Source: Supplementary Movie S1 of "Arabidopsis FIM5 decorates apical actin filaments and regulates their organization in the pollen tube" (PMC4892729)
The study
The authors ask what fimbrin5 (FIM5), an actin-bundling protein preferentially expressed in pollen, does in Arabidopsis thaliana pollen tubes. They compare wild-type tubes with tubes of fim5 loss-of-function mutants.

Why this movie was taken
It is part of the basic description of where FIM5 is in a living tube over time. The tube carries FIM5 fused to EGFP, driven by the FIM5 promoter, in the fim5 mutant background (FIM5pro:FIM5-EGFP;fim5). Grey level reports FIM5-EGFP fluorescence: brighter means more of the protein. No other marker is shown. Tubes were chosen once their average length was about 200 µm. Imaging was by spinning disc confocal microscopy, as z-stacks with 0.5 µm steps taken every 2 s; whether each frame is a projection or a single plane is not stated. Single panel, one tube, with its tip towards the top. The printed clock runs from 0 to 198 s over 100 frames. Scale bar 5 µm.

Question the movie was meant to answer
How is FIM5-EGFP distributed in the pollen tube, and does that distribution change over time?

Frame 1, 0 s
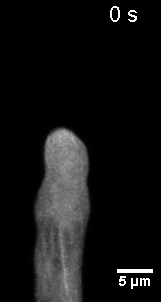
A pollen tube is a single cell that elongates only at its dome, where secretory vesicles fuse and supply new membrane and wall. Actin organises that delivery: in pollen tubes generally, long axial cables in the shank carry myosin-driven organelles and vesicles forward, while the apex and subapex hold finer, fast-turning-over filaments. Fimbrins crosslink filaments into tight bundles, so FIM5's location suggests where bundling could occur. Here FIM5-EGFP, driven by its own promoter, is the tube's only FIM5 if the mutant makes none, and the movie asks whether its distribution stays fixed as the tube lives, and presumably grows.

At the start, FIM5 sits in two zones. In the shank, from roughly 13 µm behind the tip, it decorates longitudinal strands, one of them distinctly brighter, which are probably actin bundles, though actin itself is unlabelled. Ahead of them FIM5 forms a fine-grained haze, slightly stronger in the dome, with no resolved cables. That haze could be unbound protein, FIM5 on filaments too fine or mobile to resolve, or simply more accessible cytoplasm where large organelles are excluded. The tube narrows about 6 µm behind the tip and swells behind that, perhaps a record of uneven past growth; one frame cannot show whether it is elongating now.

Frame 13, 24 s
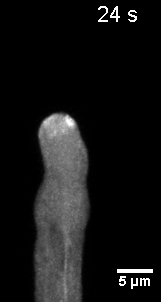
The tube is elongating, and FIM5 is regrouping within its dome. The tip advances about 2 µm while the constriction and swelling stay put, so expansion is confined to the apex. Most of that advance comes in the first 16 s (roughly 7 µm/min); growth then nearly stalls, with the dome displaced to one side of the older axis.

During the faster phase FIM5 resolves into short, changing strands and flecks in the dome, leaving the extreme apex relatively dim. As growth slows, FIM5 fills the apex, brightening first on one flank; by 24 s an intense patch occupies the opposite shoulder. Changes within seconds argue for redistribution or binding rather than new synthesis. FIM5 is probably loading onto newly assembled or bundled apical filaments, although crowding of existing filaments could look similar. One slowdown cannot show whether this accumulation restrains growth or follows from it.

The main shank strand persists, though it shifts and varies in brightness, suggesting a longer-lived bundle than those at the apex.

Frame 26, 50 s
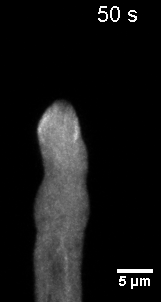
Growth picks up again as FIM5 withdraws from the extreme apex and streams rearward. The tip barely extends until 32 s, creeps at about 2–3 µm/min until 42 s, then reaches roughly 5 µm/min, pushing out a narrower, FIM5-poor dome.

Before this acceleration the intense shoulder patch does not simply weaken: it moves inward and back, about 2.4 µm by 30 s and a further 1.5 µm by 42 s, thinning to an oblique fleck. Meanwhile the opposite shoulder brightens, FIM5 forms an arc beneath the apex at 32 s, and its edge on that flank spreads back about 2 µm by 38 s. From 36 s the arc opens into oblique strands on both flanks. One flank's band slides back about 2.5 µm by 50 s (about 11 µm/min); the other holds its wall position after about 40 s and is outgrown by the tip.

In Arabidopsis, actin filaments grow inward from the apical membrane (PMC7744591), so FIM5 is probably riding on filaments carried or elongating rearward, though loss in front and assembly behind could add to this. This second cycle strengthens the link between a FIM5-filled apex and slow growth, without showing cause. The cleared apex may be open to vesicles, which are not labelled here. The shank strand fades by 46 s and partly returns, through altered binding or a focus shift.

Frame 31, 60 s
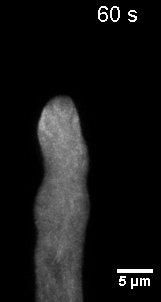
The tube keeps extending, about 0.8 µm in 10 s (roughly 4.5–5 µm/min, about as fast as late in the previous interval), while the strong FIM5 bands on its subapical flanks come apart. Within 2 s one band breaks into flecks and short oblique strands. The other keeps only a rear part, angled inward, which lies about 0.5 µm farther back than before and nearly vanishes by 54 s. It therefore continues its rearward slide as it is lost, which suits filaments moving or elongating rearward while being dismantled, though they could also have left the focal plane.

By 56 s FIM5 is mostly diffuse; at 58 s fine, roughly parallel strands appear on the first flank, then give way by 60 s to a weak edge band with a short spur bending inward from its rear. FIM5 is probably binding filaments that turn over within seconds, rather than a lasting subapical scaffold. The extreme apex stays FIM5-poor, so growth continues without strong flank bands.

In the shank, the main strand shifts and fades while a fainter central one appears, so bundle position or binding also changes there, or focus does.

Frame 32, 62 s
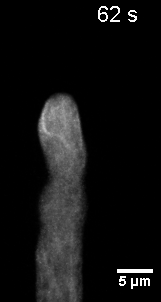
FIM5 now marks a continuous strand in the subapex, where 2 s earlier it gave a weak edge band and a short inward spur. The strand follows one flank from about 3 to 5 µm behind the tip, then bends inward at the place of that spur and crosses obliquely toward the tube's centre. It is probably a bundle of filaments linking the cortex to the interior, and it extends an arrangement already faintly present, by further assembly or by FIM5 gathering existing filaments.

A change of focal plane could also have made it stand out. The swollen region looks more than 1 µm narrower, dimmer and softer-edged, and a walled cell is unlikely to shrink that much in 2 s. The apparent tip advance of about 0.4 µm is therefore an unreliable growth rate, and the differently arranged shank strands need not mean remodelling. The extreme apex still lacks a strong FIM5 patch, so the new strand does not mark a return to the FIM5-filled apex seen during the slowdown.

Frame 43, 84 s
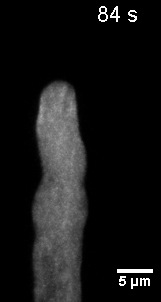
The tube keeps elongating, about 1.8 µm in 22 s (roughly 5 µm/min), while FIM5 repeatedly gathers and disperses in the subapex. The crossing strand is gone by 64 s; at 66 s a short streak marks the same flank and a weaker band the opposite one. These fade into haze by 72 s. By 76 s a new streak marks the first flank, again about 3–4 µm behind the tip and so about 1 µm farther forward along the tube. At 80 s FIM5 marks a hook there and a separate inner strand; by 84 s weak flank bands remain, with a faint oblique strand reaching close to the apex.

Because the streak disappears before reappearing farther forward, FIM5-decorated filaments are probably being rebuilt at a site that follows the tip, although movement through focus could contribute. Growth continues through this turnover without a FIM5-filled dome. The swelling's full width is back within 2 s, supporting a focus or position shift at 62 s. The shank shows no persistent bright strand, only a faint short stretch within the swelling late on, weakening the earlier suggestion of a stable bundle.

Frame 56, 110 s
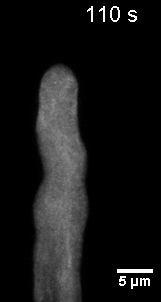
The tube adds about 2.3 µm in 26 s, with no lasting FIM5 patch in the dome. Measured against the wall behind it, the tip slows to about 3–4 µm/min from 84 to 96 s, with little advance at 88–94 s, then runs at roughly 6–7 µm/min to 110 s. The whole tube drifts and springs back at 98 s, so the tip's apparent halt then is not a growth pause. During the real lull FIM5 in the dome is weak and diffuse, about as bright as in the shank, with a faint streak and then a diffuse patch on one shoulder. A slowdown therefore need not bring the FIM5-filled apex seen earlier.

As growth recovers, FIM5 marks a short oblique strand inside the dome at 102 s, about 2–4 µm behind the tip, which is gone by 106 s; by 110 s weak flecks mark the other shoulder. This is consistent with apical filaments that turn over or move within seconds.

The shank differs: FIM5 reappears on an axial strand that sharpens through 106 s and is still partly visible at 110 s. This revives the idea of longer-lived bundles there, though focus may affect their visibility. The strand is clear only about 20 µm or more behind the tip, versus 13 µm at the start, so strong bundling has probably not kept pace with growth.

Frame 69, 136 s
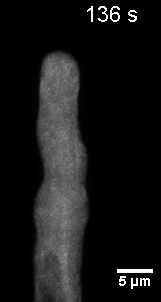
Growth is slowing again as FIM5 cycles through the apex and subapex. The tube adds about 2 µm in 26 s, at roughly 5–6 µm/min until 124 s and about 3 µm/min afterward, while its dome becomes blunter. FIM5 first spreads as weak haze near the apex, then at 124 s marks both flanks about 3–5 µm behind the tip. These bands weaken by 128 s. At 132 s one flank has a streak again, and a modest patch lies just under the apex; by 136 s both have dispersed into dome haze. The streak returns to nearly the same wall position as that flank's earlier band. The tip has advanced only about 0.5 µm between them, so this recurrence shows local turnover but cannot tell a site that follows the tip from one fixed on the wall. The apical patch appears after slowing begins, so here it is unlikely to have started the slowdown.

In the shank, the axial FIM5 strand wavers but persists on roughly the same line. Beside it, a FIM5-poor region now has a rounded front about 28 µm behind the tip, probably a vacuole or other large organelle excluding the protein.

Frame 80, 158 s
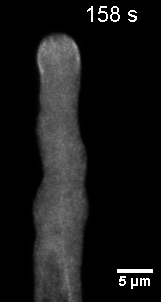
The tube speeds up again, then begins to ease, as FIM5 moves from a thin apical strand to the shoulders. It adds about 2.4–2.5 µm, at roughly 7 µm/min until 154 s and perhaps 4–5 µm/min in the last 4 s, too short a span to call a clear slowdown. The dome first becomes pointed and lopsided, then rounds out about 0.5 µm wider than before, so expansion is forming a new bulge. This supports reading the older swellings as records of uneven growth.

FIM5 gathers beneath one shoulder at 140 s, then marks an axial strand reaching almost to the apex at 144 s and an oblique one toward the opposite shoulder at 150 s. FIM5 also rises across the dome relative to the shank from about 144 s. Fast growth therefore tolerates FIM5 near the apex. By 154 s the opposite shoulder carries a cortical band, and by 156–158 s both flanks do, probably as FIM5 binds newly assembled or bundled filaments. Both the bands and the dome signal appear before any marked slowdown, but that does not establish cause.

In the shank, the axial strand reaches forward into the swelling at 144 s and again faintly at 156 s; otherwise it is clear only farther back. The FIM5-poor region barely advances, so the organelle there has not followed the tip.

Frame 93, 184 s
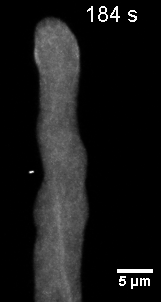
The tube passes through a slow phase with a FIM5-rich dome, then grows toward one side as that signal falls. It adds about 0.7 µm from 158 to 172 s (roughly 3 µm/min), then about 1.5 µm by 184 s (roughly 7–8 µm/min), leaving the new bulge behind as shoulders. During the slow phase FIM5 builds up as haze across the dome, peaking near 168 s at about 1.4 times the shank level, while flank bands alternate: one brightens at 160–162 s, the opposite one at 166 s. The haze declines as growth speeds up, and flank bands sharpen again from 178–180 s. This resembles the first slowdown, though the dome signal began rising before this one, so cause remains open. Band strength is poorly tied to growth rate.

The tip bends toward the more strongly marked flank, but one turn cannot show that FIM5 steers it. On that flank the band recurs about 4–5 µm behind the tip and so moves forward along the wall, supporting a site that follows the tip. On the other flank it stays near one wall position and is outgrown. Both are probably produced by turnover of cortical filaments.

In the shank, a thin FIM5 line flickers forward past the constriction at 166–168 s, shrinks back by 170–176 s, then reaches the constriction again by 180–184 s, through bundle extension, FIM5 loading or focus. The FIM5-poor region retreats about 3.5 µm by 166 s and then fades, suggesting the organelle moved rearward or out of focus.

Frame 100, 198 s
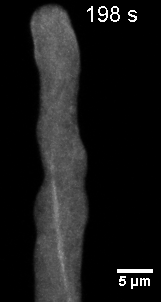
The tube keeps growing quickly and turning toward the same side, while FIM5 disperses from its flanks and concentrates on the shank strand. The tip adds about 1.9 µm in 14 s (about 8 µm/min). On the outer flank of the turn, the band shifts forward into a shoulder patch by 192–194 s, then disperses. The inner band weakens, recovers at 192–194 s and nearly disappears by 198 s. It creeps forward along the wall by well under 1 µm, so the tip leaves it behind, from about 5 to 6 µm. That favours local turnover of cortical filaments and makes direct steering by this band less likely, since the wall beside it is no longer visibly expanding.

In the shank, the strand sharpens and its bright part reaches the constriction, with a fainter extension beyond. FIM5 is probably loading onto a lengthening or tightening bundle, though focus may contribute. Clear bundling therefore roughly keeps pace with growth here, although it still starts farther behind the tip than at 0 s.

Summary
The pollen tube elongates at its dome while FIM5 changes location on two timescales. Pollen-tube actin generally directs vesicles toward the growing tip, and FIM5 can bundle it; neither actin nor vesicles are labelled here. The tip advances about 17 µm in 198 s (about 5 µm/min), unevenly: it slows around 16–40, 88–96, 124–136 and 158–172 s.

In the apex and subapex, FIM5 alternates within seconds between haze, short strands and cortical flank bands. It fills the dome in two of the slow phases, reaching about 1.5 times the shank level near 32 s and 1.4 times near 168 s. It does so only weakly around 132 s and not at 88–94 s, and flank bands also occur during fast growth (180–184 s). Between 24 and 52 s, patches and bands stream rearward, at about 10 µm/min along one flank. FIM5 probably follows filaments that assemble at the tip, bundle, move back and disperse.

In the shank, an axial strand is present at 0 s, obscure by 84 s, visible again by 110 s, and strong and extended forward by 198 s. It probably marks a longer-lived bundle, although focus affects its visibility. The final fast growth bends the tube sideways.

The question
The movie answers this partly. FIM5-EGFP occurs throughout the visible cytoplasm, on axial strands in the shank (0, 158, 198 s), and on transient cortical bands or fine strands near the tip (60, 84, 158 s). Its distribution clearly changes: apical patterns reorganise within 2–10 s, whereas the shank strand persists for tens of seconds. The extreme apex is often FIM5-poor, but not always.

The movie cannot show that every strand is actin, separate bound from free FIM5, or establish that FIM5 controls growth. Unstated projection, focus and position shifts (62, 98 s) and overall dimming, probably bleaching, limit intensity comparisons. There is one tube and no mutant comparison.

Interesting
First, flank bands behave in more than one way: some slide rearward faster than the tip grows (24–52 s), some keep 4–5 µm from the advancing tip (158–184 s), and some stay on the wall and are outgrown. Actin filaments grow inward from the apical membrane in Arabidopsis (PMC7744591), so the slide may be FIM5 riding on them. Confidence is fair for the motion, low for its cause; two-colour imaging with an actin marker, plus FRAP, would separate filament movement from FIM5 exchange.

Second, slow phases produce blunt or wide domes, and the bulge formed by 158 s remains in the wall. The dome's FIM5 rises from about 144 s, before that slowdown, and falls as growth resumes. Forward and sideways expansion may become uncoupled as growth fluctuates. I am fairly sure of the shape record, unsure of its cause or link to FIM5. Longer recordings of several tubes, with pectin or vesicle markers and fim5 controls, would test it.

Third, the clear shank strand starts about 13 µm behind the tip initially but about 20–25 µm at the end, despite extending forward late; a thin line briefly reaches 13 µm again at 168 s. Bundling may lag growth, then catch up. Confidence is low because of focus; full z-stacks with an actin marker, tracking the bundle's front against growth rate, would help.

